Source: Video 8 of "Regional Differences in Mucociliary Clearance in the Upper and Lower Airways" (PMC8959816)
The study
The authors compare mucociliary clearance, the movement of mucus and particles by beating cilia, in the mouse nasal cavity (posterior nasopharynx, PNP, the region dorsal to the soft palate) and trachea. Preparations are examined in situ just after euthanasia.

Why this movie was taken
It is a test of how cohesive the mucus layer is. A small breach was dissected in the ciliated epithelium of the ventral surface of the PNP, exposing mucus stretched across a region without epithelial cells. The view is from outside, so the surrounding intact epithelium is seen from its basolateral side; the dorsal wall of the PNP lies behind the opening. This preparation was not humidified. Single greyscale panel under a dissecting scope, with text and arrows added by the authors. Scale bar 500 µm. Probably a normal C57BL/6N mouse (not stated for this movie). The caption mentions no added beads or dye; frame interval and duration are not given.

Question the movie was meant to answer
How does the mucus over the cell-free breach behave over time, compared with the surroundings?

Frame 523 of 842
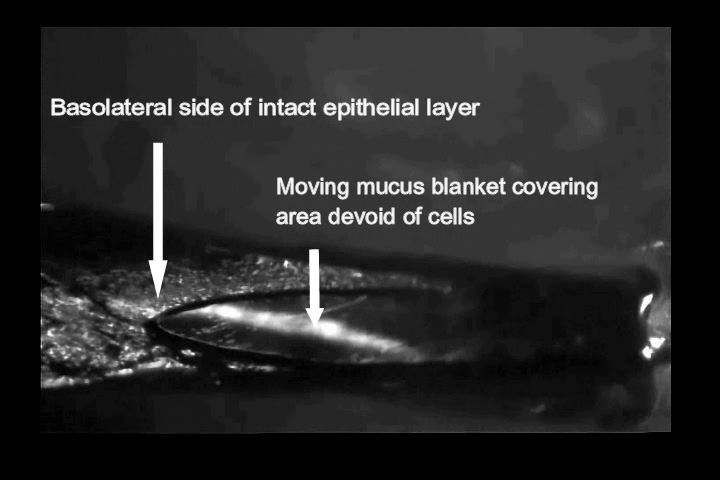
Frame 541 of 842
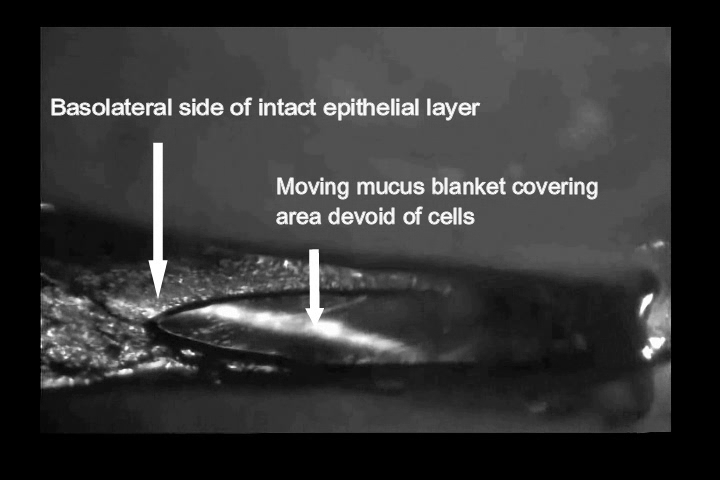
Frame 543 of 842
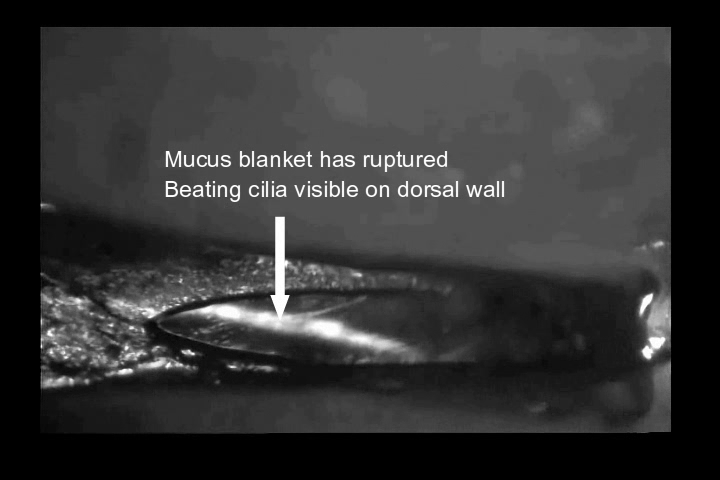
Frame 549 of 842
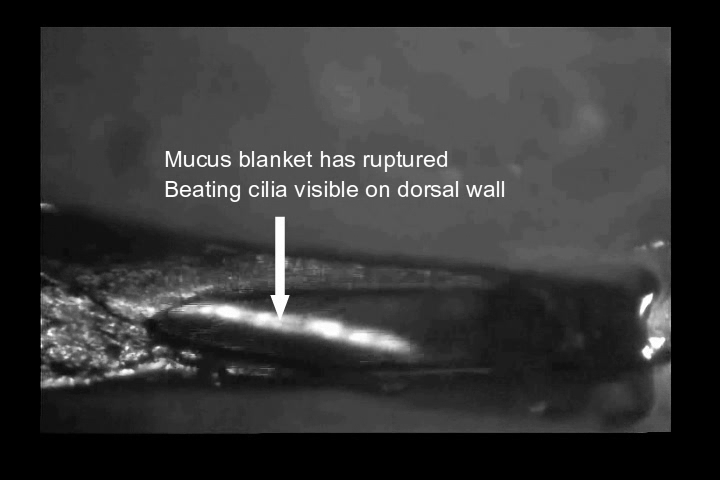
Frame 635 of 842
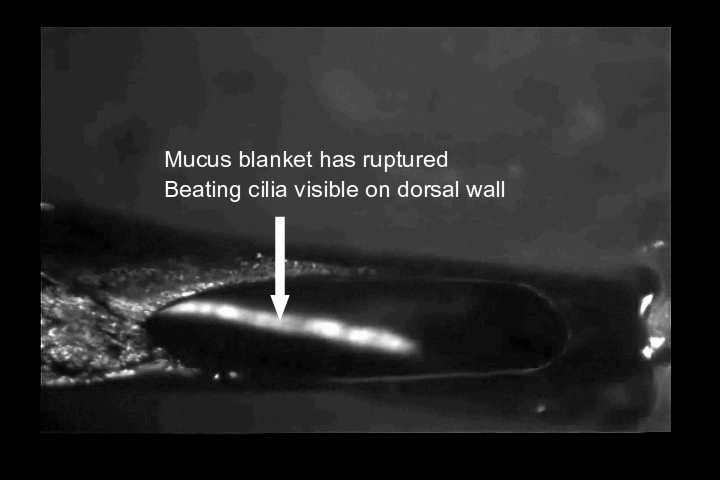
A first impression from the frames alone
The mucus film appears to hold the cut margins together, and they spring apart when it fails. Seen: the film is lost within about two frames at 547-549 with no shot change. The tissue on the two long sides then lies roughly 40 µm farther out per side within a few frames and creeps outward afterwards, while distant tissue barely moves. Established: a wet film carries surface tension, and a mucin gel can also carry elastic tension. Inference: the blanket was load-bearing across the direction of transport as well as along it. The fast step followed by creep resembles viscoelastic relaxation of soft tissue after a load is removed. The background does not mention this mechanical coupling between mucus and wall. Surface tension alone could explain it.

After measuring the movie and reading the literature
Breach margins spring apart when mucus film bursts
In one mouse nasal passage, when the thin mucus film across a cut burst, the tissue beside the middle of the cut moved outward by about 20-45 micrometres on each side, as if the film had been pulling the edges together, which the surface tension of any wet film could do.

A small window cut in the floor of a mouse nasopharynx is bridged by a film of mucus. When the film bursts, the tissue beside the window moves outward. This is one event in one preparation, and no test of its cause (surfactant, saline film, humid air) can be run from these movies.

The film is intact at frame 547, mostly lost at 549 and gone at 551. There is no cut: exposure is smooth and the far-right bright patch does not shift. Of 30 independent tissue patches that could be followed from 547 to 551, 24 moved outward, 5 stayed and 1 read inward, probably a mismatch; by 561, 27 of 29 were outward. The same test before rupture gives 1 of 44, 0 of 42 and 3 of 34. Sixteen of 46 patches could not be followed. Near mid-breach the step is 20-45 µm per side; near the left end it is about 1-2 px or less. The right half has no texture to follow. Afterwards the bright rim drifts out 13-24 µm with a time constant of 59-73 frames; tissue points creep less, and some late tracks reverse.

Opposite motion on the two sides, largest near mid-breach, is what release of a transverse pull would give. It argues against a camera bump or splice and against a purely optical effect, though an optical or rotational share is likely. One result does not fit simply: tissue left of the breach moved 1.0-1.5 px toward it in 20 of 25 patches, where release of equal tension in all directions should push it away. A slit opening sideways may draw its ends in; that is untested.

What supplied the pull is not shown. A rough estimate with assumed values gives 15-60 µm from the surface tension of two wet faces alone. Mucin elasticity or drying stress may add to it. The creep resembles tissue relaxation, but drying or drainage could do the same. The film was still sliding before rupture.

It does not clearly repeat. In the tracheal movie tissue just outside the hole moved about 3 µm, slightly inward on one side, with a pipette disturbing it. In the unruptured nasopharynx movie, tissue never stepped more than 0.24 px.

The passages, legends and figures read report transport and rupture, not margin recoil. The nearest opened work is recoil of elastic mucus strands in cystic fibrosis pigs. I rate this a real but ordinary mechanical effect, a new case of a known kind.

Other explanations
1. Optical only: a meniscus vanishes, and wet glints or refraction shift. For: scores fall, 16 of 46 patches fail, the upper strip narrows, some glints drift back. Against: patches on bare-looking tissue beside the opening move in an ordered pattern, growing from the left end to mid-breach, in opposite directions on the two sides. About 10% as sole cause; a partial share, or margin rotation, is likely.
2. Hidden cut, stage bump or focus jump. Against: opposite motion of the two sides, far-right shift 0.0 px, smooth exposure. About 2%.
3. Wall moved first and tore the film. Against: 0 of 42 and 1 of 44 patches moved just before rupture; margin medians within 0.23 px over 229-543. With every other frame decoded, motion inside 547-549 cannot be ordered. About 6%.
4. Elastic mucin tension or drying stress, rather than surface tension, as the dominant load: about 30% given that tension is real. No progressive inward pull over 229-543 argues mildly against rising drying tension in that shot.

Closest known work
PMC9060506 (opened, passages; nearest): elastic mucus strands in cystic fibrosis pigs make carried microdisks recoil abruptly. Same: mucus can hold tension and recoil. Differs: tension along transport, tethered strands, particles move rather than wall.
PMC8959816 (opened, source): same film, rupture reported; margin recoil not.
PMC6894196 (opened, passages): review of airway-liquid rheology and surface tension; alveolar values up to about 30 mN/m; no free film holding cut tissue in the passages read.
PMC11069407, PMC9338979 (abstracts only): surface tension deforming soft matrix or substrate; same principle, other systems.
PMC10366990 (abstract only): recoil after laser cuts as a tension test; the load there is cytoskeletal.
Left as new: outward movement of mucosal margins when a free mucus film fails, seen once.

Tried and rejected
First template boxes mixed tissue with the text arrow and glare; only clean regions are used. Dark-line tracking jumped between features and was not used. The dense patch field used overlapping patches, so its n values (78, 19, 130) are not independent; a check replaces it for counts. A static-film idea from two-frame steps was wrong: longer lags and kymographs show sliding. Gradual narrowing before rupture was not seen. A claim that motion fades with distance from the edge was dropped: too few patches. Comparison across the 221-223 cut was not attempted. Searches in checks found no report of this recoil; they cover only open titles and abstracts.

